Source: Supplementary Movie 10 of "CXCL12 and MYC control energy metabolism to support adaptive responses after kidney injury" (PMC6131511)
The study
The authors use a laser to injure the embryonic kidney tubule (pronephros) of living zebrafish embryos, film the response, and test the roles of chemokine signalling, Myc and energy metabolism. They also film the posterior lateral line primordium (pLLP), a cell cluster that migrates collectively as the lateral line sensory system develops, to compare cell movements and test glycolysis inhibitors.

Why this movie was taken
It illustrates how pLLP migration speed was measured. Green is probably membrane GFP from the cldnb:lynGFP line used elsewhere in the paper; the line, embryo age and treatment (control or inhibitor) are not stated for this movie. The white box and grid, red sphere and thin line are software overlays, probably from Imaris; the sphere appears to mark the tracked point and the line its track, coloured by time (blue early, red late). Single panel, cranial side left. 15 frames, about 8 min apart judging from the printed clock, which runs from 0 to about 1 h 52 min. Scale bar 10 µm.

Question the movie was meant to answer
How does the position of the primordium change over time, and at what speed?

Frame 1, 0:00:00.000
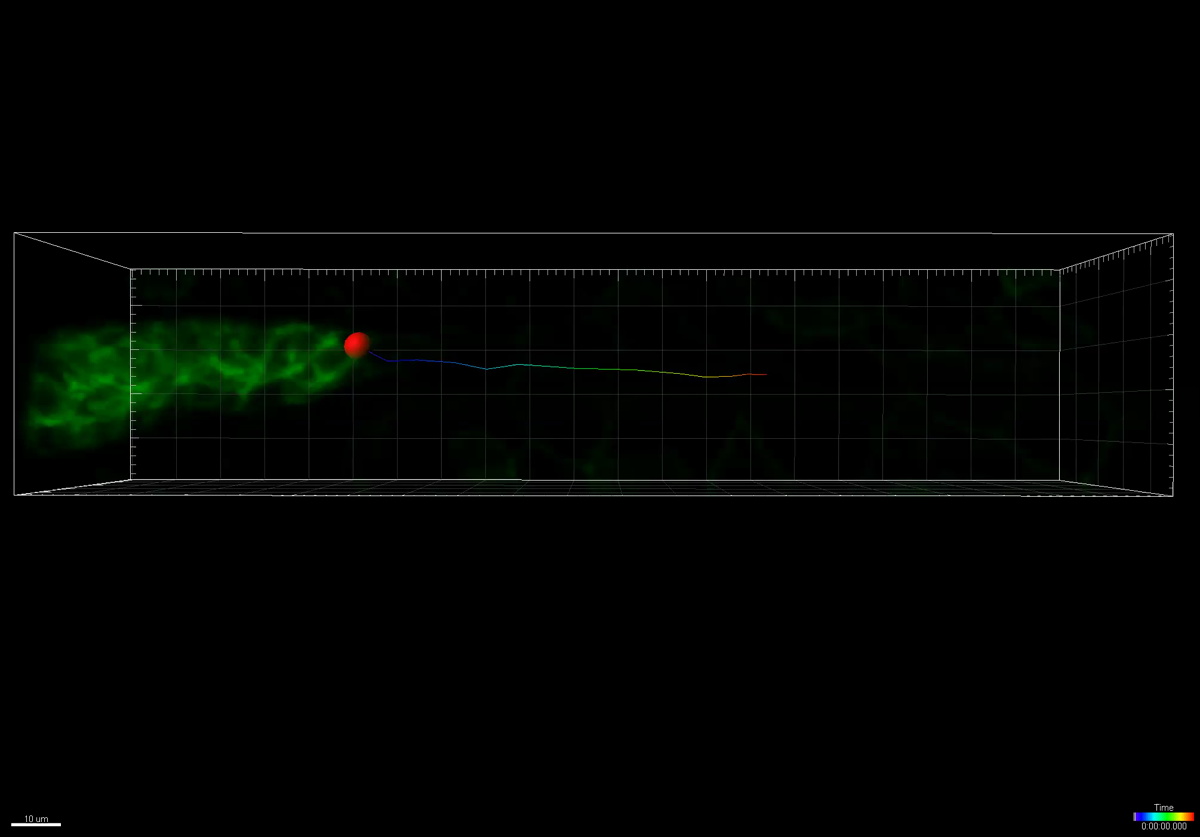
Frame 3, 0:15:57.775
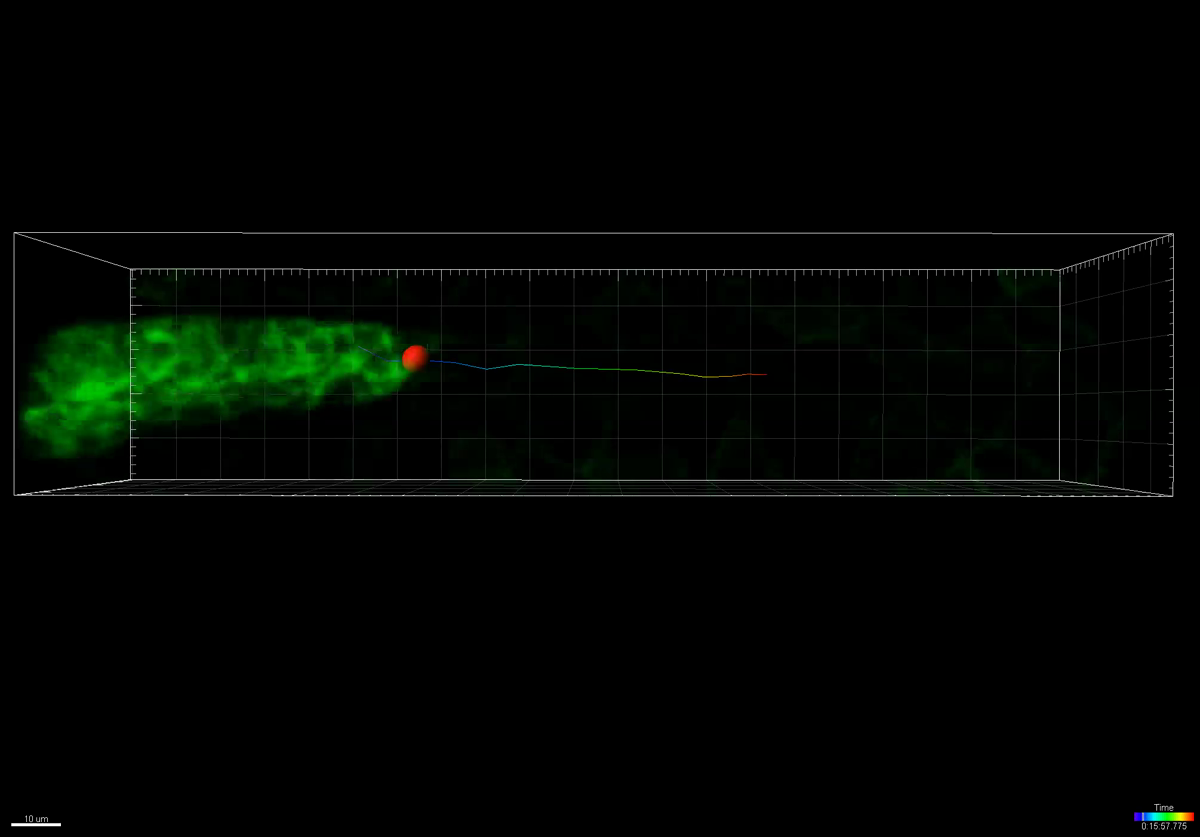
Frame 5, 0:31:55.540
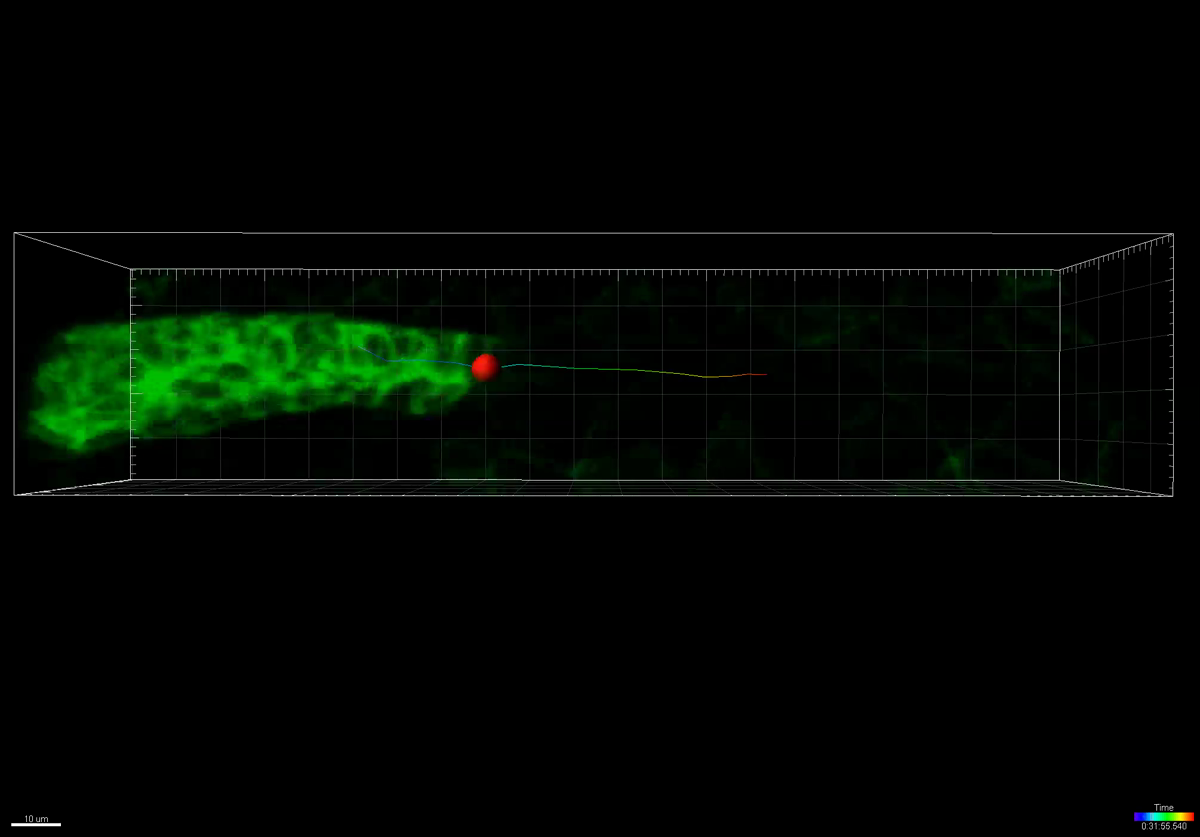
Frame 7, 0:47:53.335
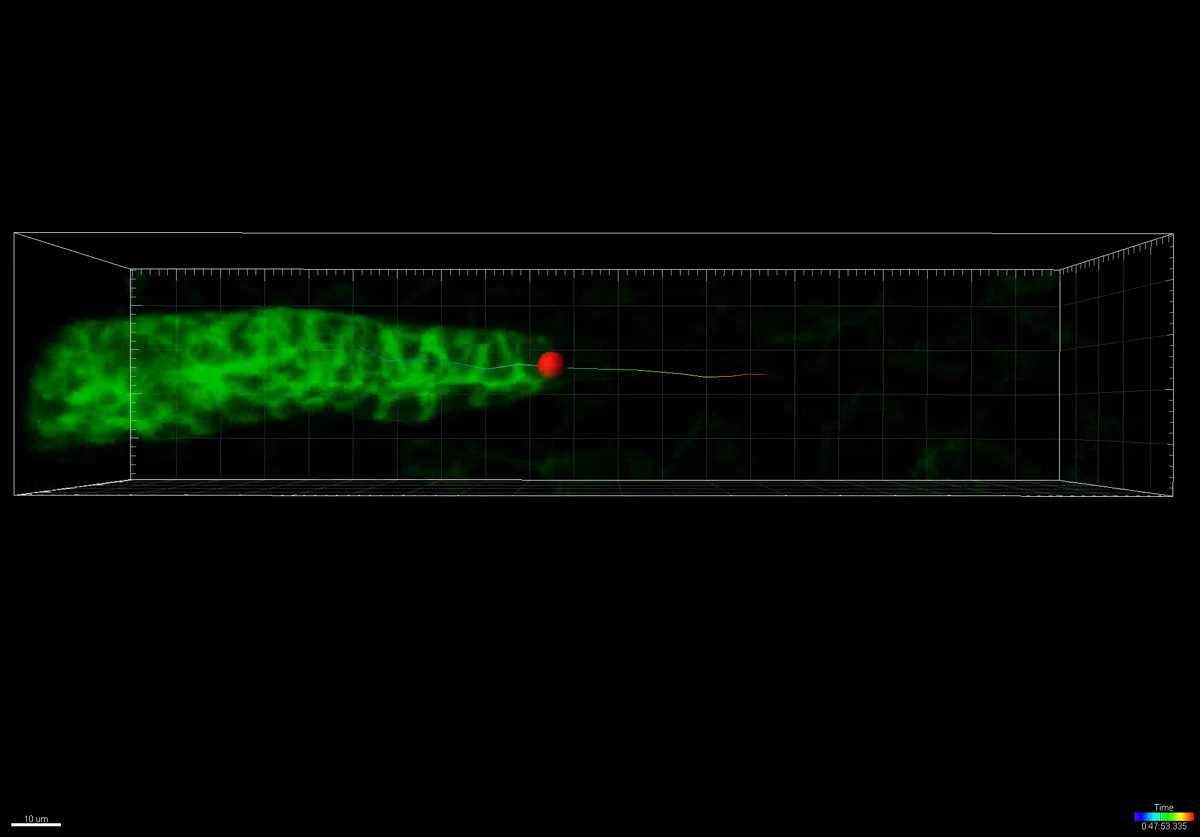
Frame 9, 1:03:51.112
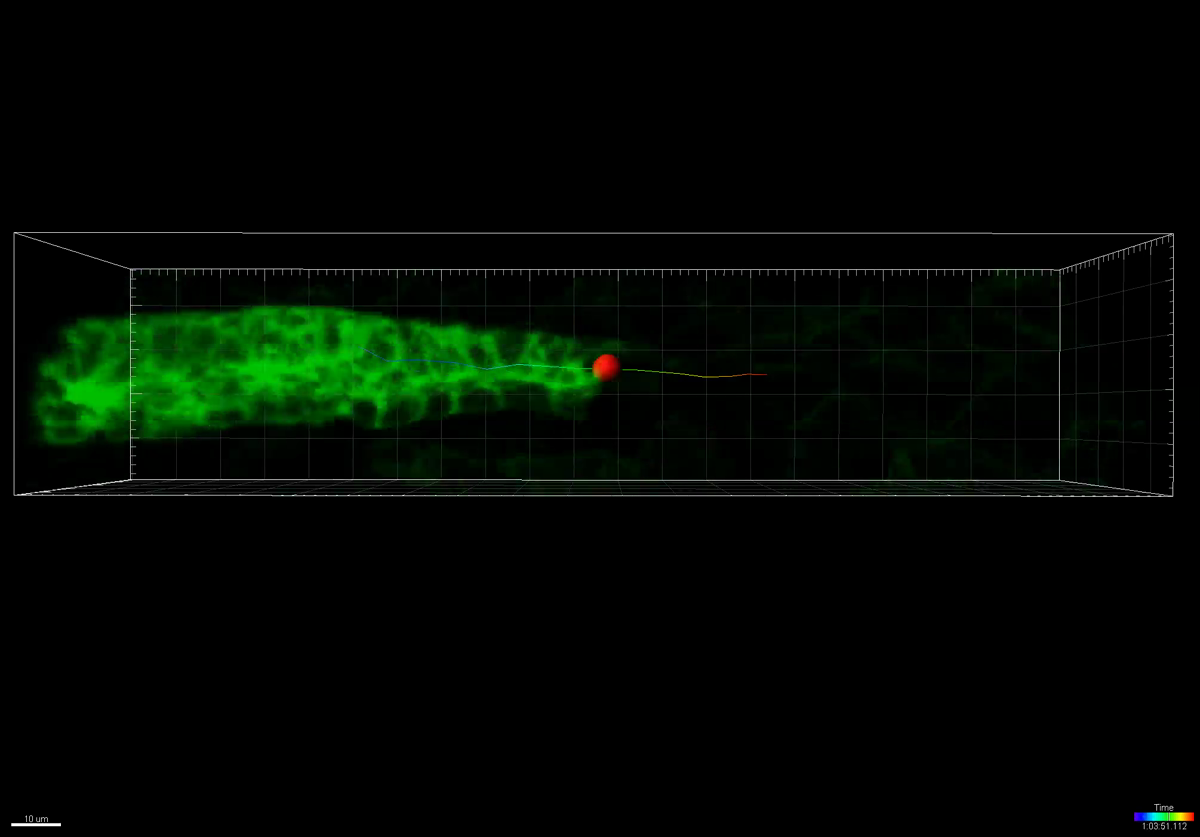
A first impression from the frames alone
Surrounding faint tissue seems to drift cranially, so the tracked speed may not be the speed over the substrate. Seen in frames: the small bright spot ahead of and below the track lies progressively more cranial from frame 2 to about frame 11. The cranial edge of the dim ventral patch shifts the same way by a similar amount. By eye this is about 15-20 µm in roughly 75-80 min, opposite to the primordium, and a streak becomes visible at the far caudal edge in frames 14-15. Inference: if the whole embryo drifts, the mean of about 44 µm/h understates migration relative to surrounding tissue by perhaps 10-15 µm/h, and uneven drift could produce part of the late slowing. If only skin slides or grows, the primordium and overlying skin are shearing past each other. The notes treated the background as stationary. The signal is dim, so identity and distance are uncertain.

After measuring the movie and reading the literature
Skin moved backwards while primordium speed was measured
In the one movie used to show how fast a migrating sensory-organ cluster travels along a fish embryo, the faint skin network around it shifts about 10-23 µm the opposite way, and the file cannot show whether the tissue the cluster crawls on moved too.

This movie illustrates how the authors measured the speed of the posterior lateral line primordium: one point at its front is followed for almost two hours. That assumes the surroundings stay still. In this one embryo they do not.

The key test is missing: no deep landmark is visible, so the file cannot show whether the tissue under the primordium moved as well.

What is seen is clear. With contrast raised, the faint green material is a network of cell outlines, most likely skin. Its junctions form continuous diagonal lines in time, and two patches in frame 2 match frame 13 better than flipped or shifted controls. All 8 tracked windows move towards the head; the six usable to the end move 50-113 px, about 10-23 µm. One direct match disagreed (-6 px, ambiguous). The motion is strongest from frame 5 to 8. Compression hides some small motion until a refresh at frame 13.

The cause is inferred. The shift varies more than twofold with position, so a rigid drift alone fits poorly. If the trunk drifted, the primordium should slow during the skin burst. Texture inside it does, from about 31 to 22.5 and back to 33 px per step, but the tracked sphere and the front edge show no coupling. The texture result depends on two of 14 steps and is uninformative without them. I lean towards a partial trunk shift plus skin sliding (45%), with skin sliding alone close behind (37%).

Relative to the imaging volume the tip moves about 44 µm/h; relative to the skin, 50-56 µm/h, with about 10% scale uncertainty. The idea that drift produces the late slowing is not supported: the primordium slows late while skin speed hardly changes.

In Movie 4, three of three landmarks outside the kidney duct move slowly towards the head. Skin there also moves slowly, without a burst. So moving surroundings recur; the fast skin shift does not.

The paper mentions no drift or reference landmark in the passages searched. Figure 9 shows control medians near 61-67 µm/h and about 50 with glycolysis inhibitors. The skin motion is of similar size to that difference, but one embryo of unknown treatment says nothing about bias between groups.

The nearest paper opened shows the primordium lifting and gripping the skin; I found no in-plane headward skin shift in the passages read. Traction-driven skin motion is untested and unlikely. This is mainly a measurement caveat; tracking somite boundaries in the raw stack would settle it.

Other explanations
1. Skin-only sliding or growth over a still trunk (about 37%). For: non-rigid pattern; sphere and front edge show no coupling to the burst. Against: texture inside the primordium slows in the two burst steps; in Movie 4 skin shows no fast sliding.
2. Rigid whole-embryo or stage drift only (about 15%). For: 8 of 8 windows move the same way with a shared burst; Movie 4 surroundings also move cranially. Against: more than twofold spatial variation; sphere and edge slopes about 3 standard errors below 1 (linear-time fit; the quadratic-time sphere slope is 0.34 +/- 0.33).
3. Unrelated structures appearing in turn, compression artefact or matching noise (about 3%). For: dim signal, compression holds blocks, some weak matches. Against: continuous diagonal lines in kymographs, matches above nulls, static overlay grid.

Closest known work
Nearest opened paper: PMC7688310 (keyword passages). The primordium migrates between somites and skin, displaces skin upwards, extends lamellipodia against it and needs it to migrate. Same: mechanical contact and skin displacement. Left as new: a cranial in-plane shift of the surrounding skin during migration, in one embryo, not found in the passages read.
PMC13286361 (keyword passages): wild type about 60 µm/h; skin separates from basement membrane and re-adheres; no in-plane skin motion or drift found.
PMC11459259 (keyword passages): wild type about 80 µm/h at constant velocity; no drift statement found.
PMC12190344 (keyword passages): no registration or drift passage found.
That embryos shift or grow in agarose and need registration is established knowledge, not tested here.

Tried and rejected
Steady drift: rejected, motion is concentrated in frames 5-8. Drift as cause of late slowing: not supported. Perspective or grid effect: grid static, depth scaling too small. Codec artefact: timing in frames 9-13 is affected, but displacement survives direct matching of frame 2 to 13 in two patches. Proof that the primordium was carried along: not reached; texture suggests it, sphere and edge do not, and the texture result loses significance without the two burst steps. The ventral-only sphere regression in a check included failed windows and was redone in a check. Fast skin sliding as a general feature: not seen in Movie 4.

